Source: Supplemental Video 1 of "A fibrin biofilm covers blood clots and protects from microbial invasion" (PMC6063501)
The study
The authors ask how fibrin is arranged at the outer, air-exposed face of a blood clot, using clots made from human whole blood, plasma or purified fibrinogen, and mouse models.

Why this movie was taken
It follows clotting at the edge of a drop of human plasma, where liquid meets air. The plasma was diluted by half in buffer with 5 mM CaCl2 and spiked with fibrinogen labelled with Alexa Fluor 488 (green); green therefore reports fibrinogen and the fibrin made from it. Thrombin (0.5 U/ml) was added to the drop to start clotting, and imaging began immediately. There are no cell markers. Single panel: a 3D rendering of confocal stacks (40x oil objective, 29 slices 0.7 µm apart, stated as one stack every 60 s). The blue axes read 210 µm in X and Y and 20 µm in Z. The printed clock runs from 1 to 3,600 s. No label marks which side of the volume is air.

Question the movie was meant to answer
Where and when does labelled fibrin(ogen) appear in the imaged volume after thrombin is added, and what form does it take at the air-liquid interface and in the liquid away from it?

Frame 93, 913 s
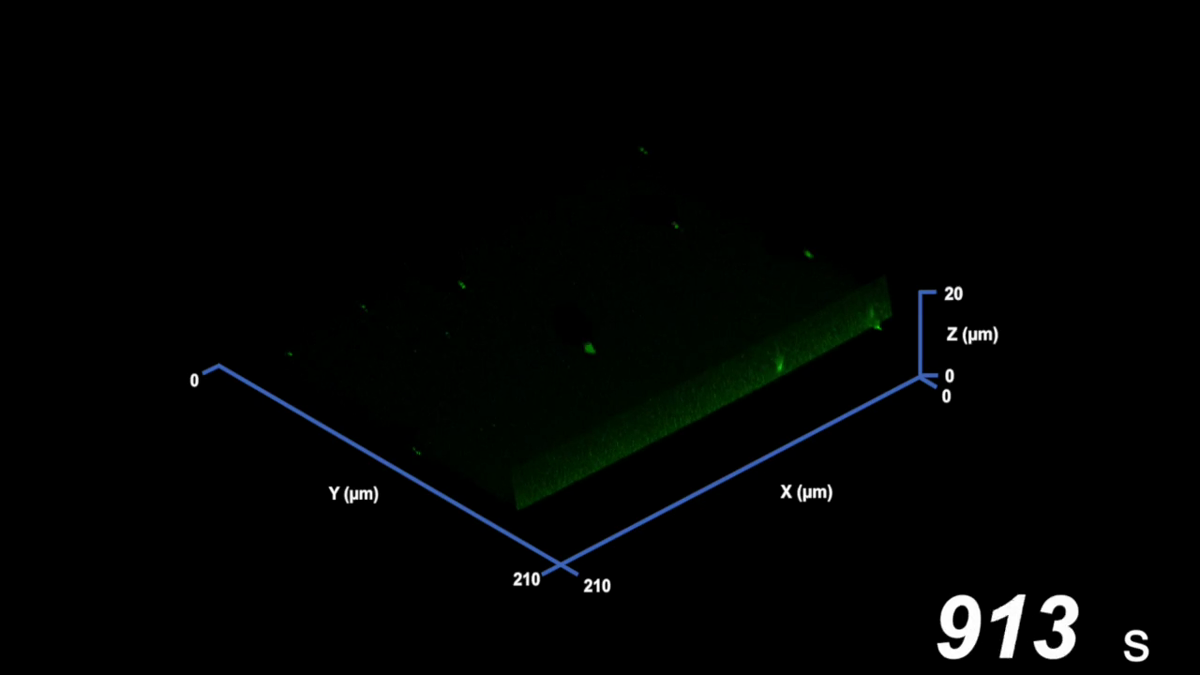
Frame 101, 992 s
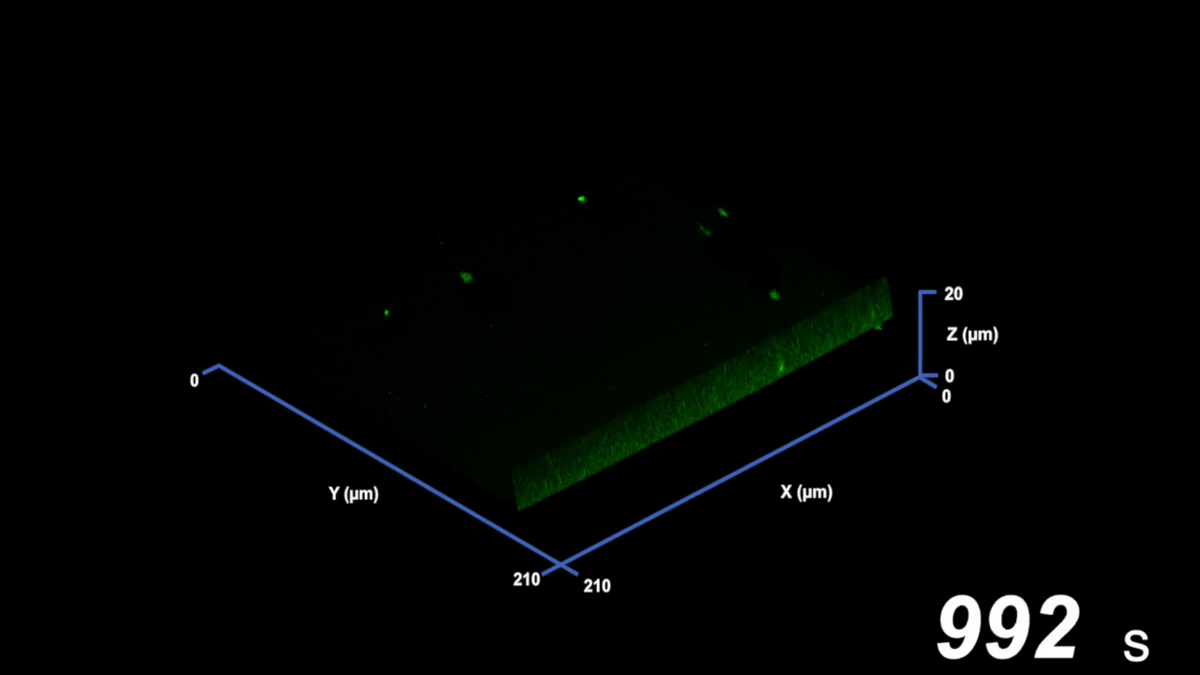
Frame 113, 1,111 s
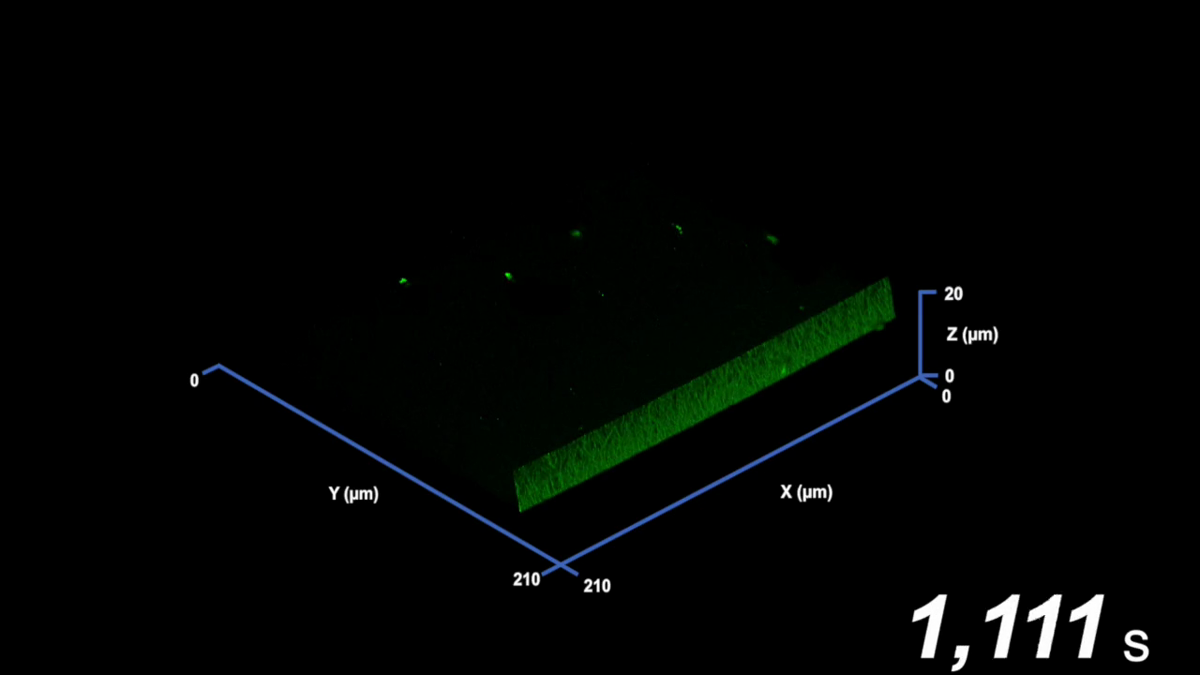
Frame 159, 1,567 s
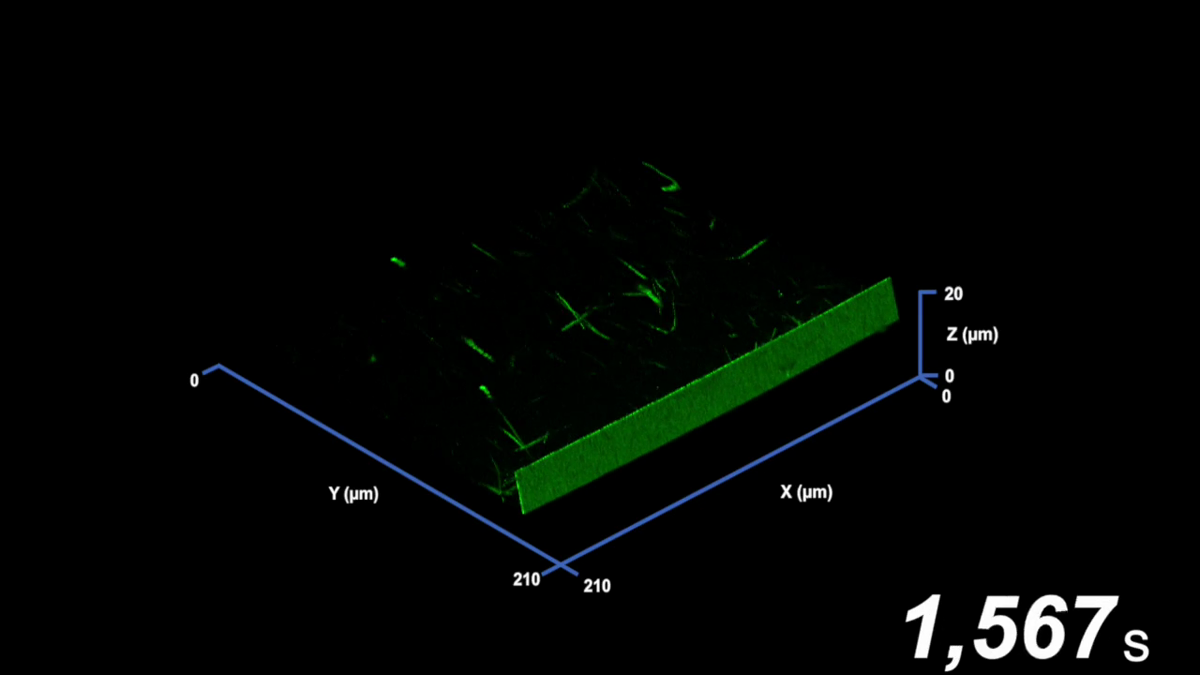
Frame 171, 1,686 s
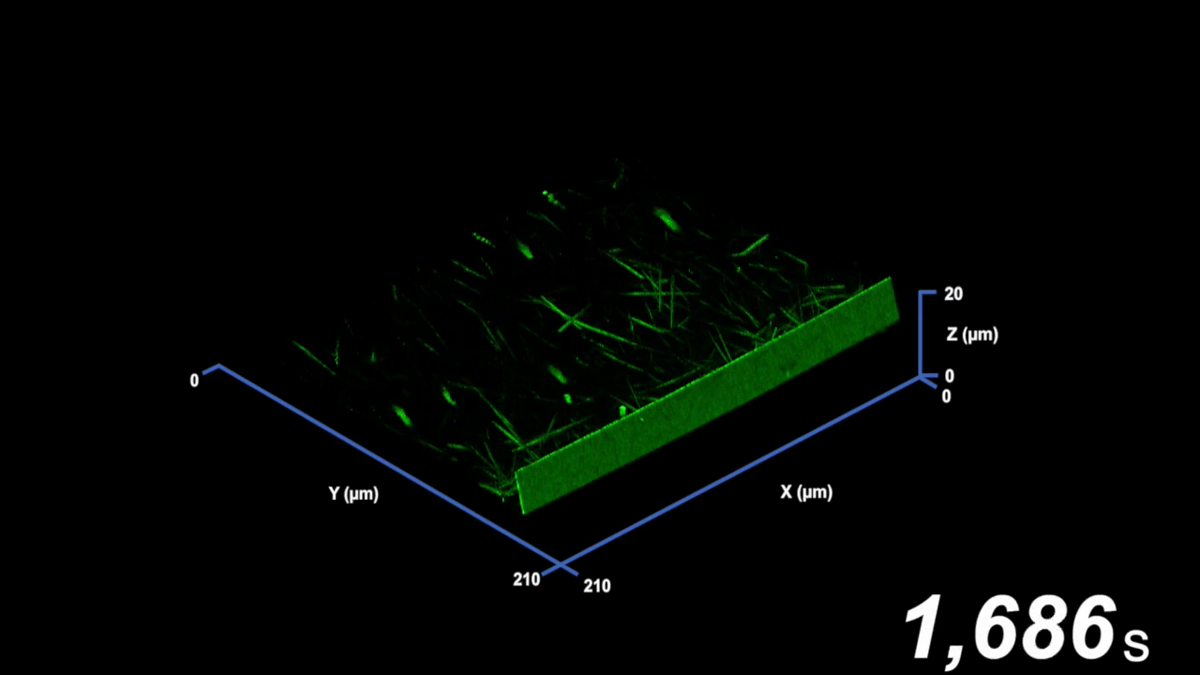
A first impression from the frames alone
The film passes through a fibrous stage before it looks continuous. Seen: the sheet is smooth until about 833 s, grained at 913 s, full of wavy streaks running through its depth at 992–1,111 s, and almost featureless by 1,320–1,389 s. Inference: the final film may be a very dense mat of fibres, or fibres embedded in an adsorbed layer, rather than adsorbed protein alone. Faint branching streaks return later, which suggests the fibrous texture persists below the bright signal. Axial blur may exaggerate the upright orientation.

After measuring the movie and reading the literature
Clot's surface film looks streaky before looking smooth
As the thin fibrin skin forms on a drop of clotting plasma, a lasting pattern of streaks appears in it and then fades as the sheet brightens; the streaks may be fibrin fibres, but the movie cannot prove that.

Whether the streaks are fibres inside the film cannot be settled from this movie: that needs raw stacks, a rotated sample or electron microscopy. What can be settled is that the streaks are there.

In clotting plasma, labelled fibrin(ogen) first gathers as a faint sheet at the air-facing edge. A streak pattern then arises in it. Video 1 holds about 50 real volumes, and the stage fills some seven or eight. Fine contrast climbs from 2.0 (frame 94) to 7.4 (115) and falls to 3.6 (151), while brightness rises from 29 to about 85. Volumes before and after match frame 115 at 0.78 (108), 0.85 (122) and 0.59 (143), so this is a lasting structure that fades in place.

A lasting pattern also appears in the tissue-factor drop, making 2 of 2 plasma drops filmed while clotting. There the match to frame 51 jumps from about 0.3 (frame 37) to 0.64-0.70 (frame 44), against a searched null of 0.13-0.21. But its contrast does not drop afterwards, so the fade is 1 of 2. The purified fibrinogen film showed no lasting texture, though noise could hide it. With GPRP I saw no streaks, but debris makes that weak.

The upright direction proves nothing: simulated grains with axial blur match it. Averaged early volumes hold slightly more straight lines than scrambled versions (z 1.4-2.9; oblique 0.5-2.2), less than my first estimate, which wrapped edge rows had inflated. Late averages and single volumes fall below the scrambled versions. I still favour fibres in or flat against the adsorbed layer (55%), because the streaks arise close to the first bulk fibres in both plasma movies and inclined ones are visible. Blurred clusters (25%) and bulk fibres just behind the film (17%) stay open. The smoothing may be partly a display limit, since face brightness stops at 85 while rim and fibres reach about 200.

The source paper reports finished films smooth outside and fibrous inside, but says the interface fibrin is not arranged as fibres. It plots fluorescence, not texture, and its stills of these movies show no streak stage at their resolution. Five searches found none either. What is new is modest: a time step in a layered structure already known. Texture measured on the raw stacks before rendering would be the first test.

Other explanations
1. Fixed grains or clusters stretched by axial blur: 25%. For: simulated blurred grains give a direction ratio of 2.0-2.5 and correlation lengths of 8 x 4 px against the real 2.5 and 10-11 x 4-5 px; dense grains also lack a line excess. Against: visible inclined streaks and the weak line excess.
2. Bulk fibres touching the back of a featureless film, as the sole account: 17%. For: published thickness is about 1-2 µm, too thin to separate here; in both plasma movies streaks start close to the first bulk fibres; tethering fibres are in Fig. 2F. Against: dense streaks at frames 101-113 when few bulk fibres are visible.
3. Noise, compression or fixed pattern: under 3%, given persistence across independent volumes in two movies.
4. Renderer opacity or display limit as the cause of the FADE (a separate question): about 40%. Face brightness stops at 85 while rim and fibres reach about 200.
5. Folds or scratches in the film: not excluded, no direct support.

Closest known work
PMC6063501 (opened, source) is nearest: same film and system, fibrous interior, film-to-fibre patches, tethering fibres, fluorescence over time. What is left as new: only the time step, a streak pattern arising in a sheet that already exists, and its fading in one movie.
PMC10503960 (opened at passages): fibrin films on clots at implant material, attributed to clot contraction; no film texture over time in the passages read.
PMC8260279 (opening of abstract only): fibrin(ogen) adsorbed on solid surfaces seen by AFM; not an air surface.
PMC6063499 (commentary on the source): not available. Five searches found no time course of film texture; titles and abstracts only.

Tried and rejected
Upright direction as real alignment: rejected, blurred grains reproduce it. My first oblique-line result (z up to 4.3): withdrawn, wrapped rows inflated it; corrected z 0.5-2.2. Single early volumes in the line test (73-101, z 2.5-4.5): not used, similar values occur before the streaks, with debris on the face. Whole-face direction values in a check after frame 141: contaminated by the bright rim. Video 2 as a clean blur control: rejected, its grain does not persist. Video 9 as a clean no-polymerisation control: rejected, even the cleanest windows hold debris (99.5th percentile 1.3-2.0 times the median). Whole-face persistence in Video 3 (0.50 before, 0.34 at onset): debris-driven, replaced by debris-poor segments; some best shifts there lie at the search limit. Late streaks as the same fibres returning: not supported. Clipping at 255 on the face: none.

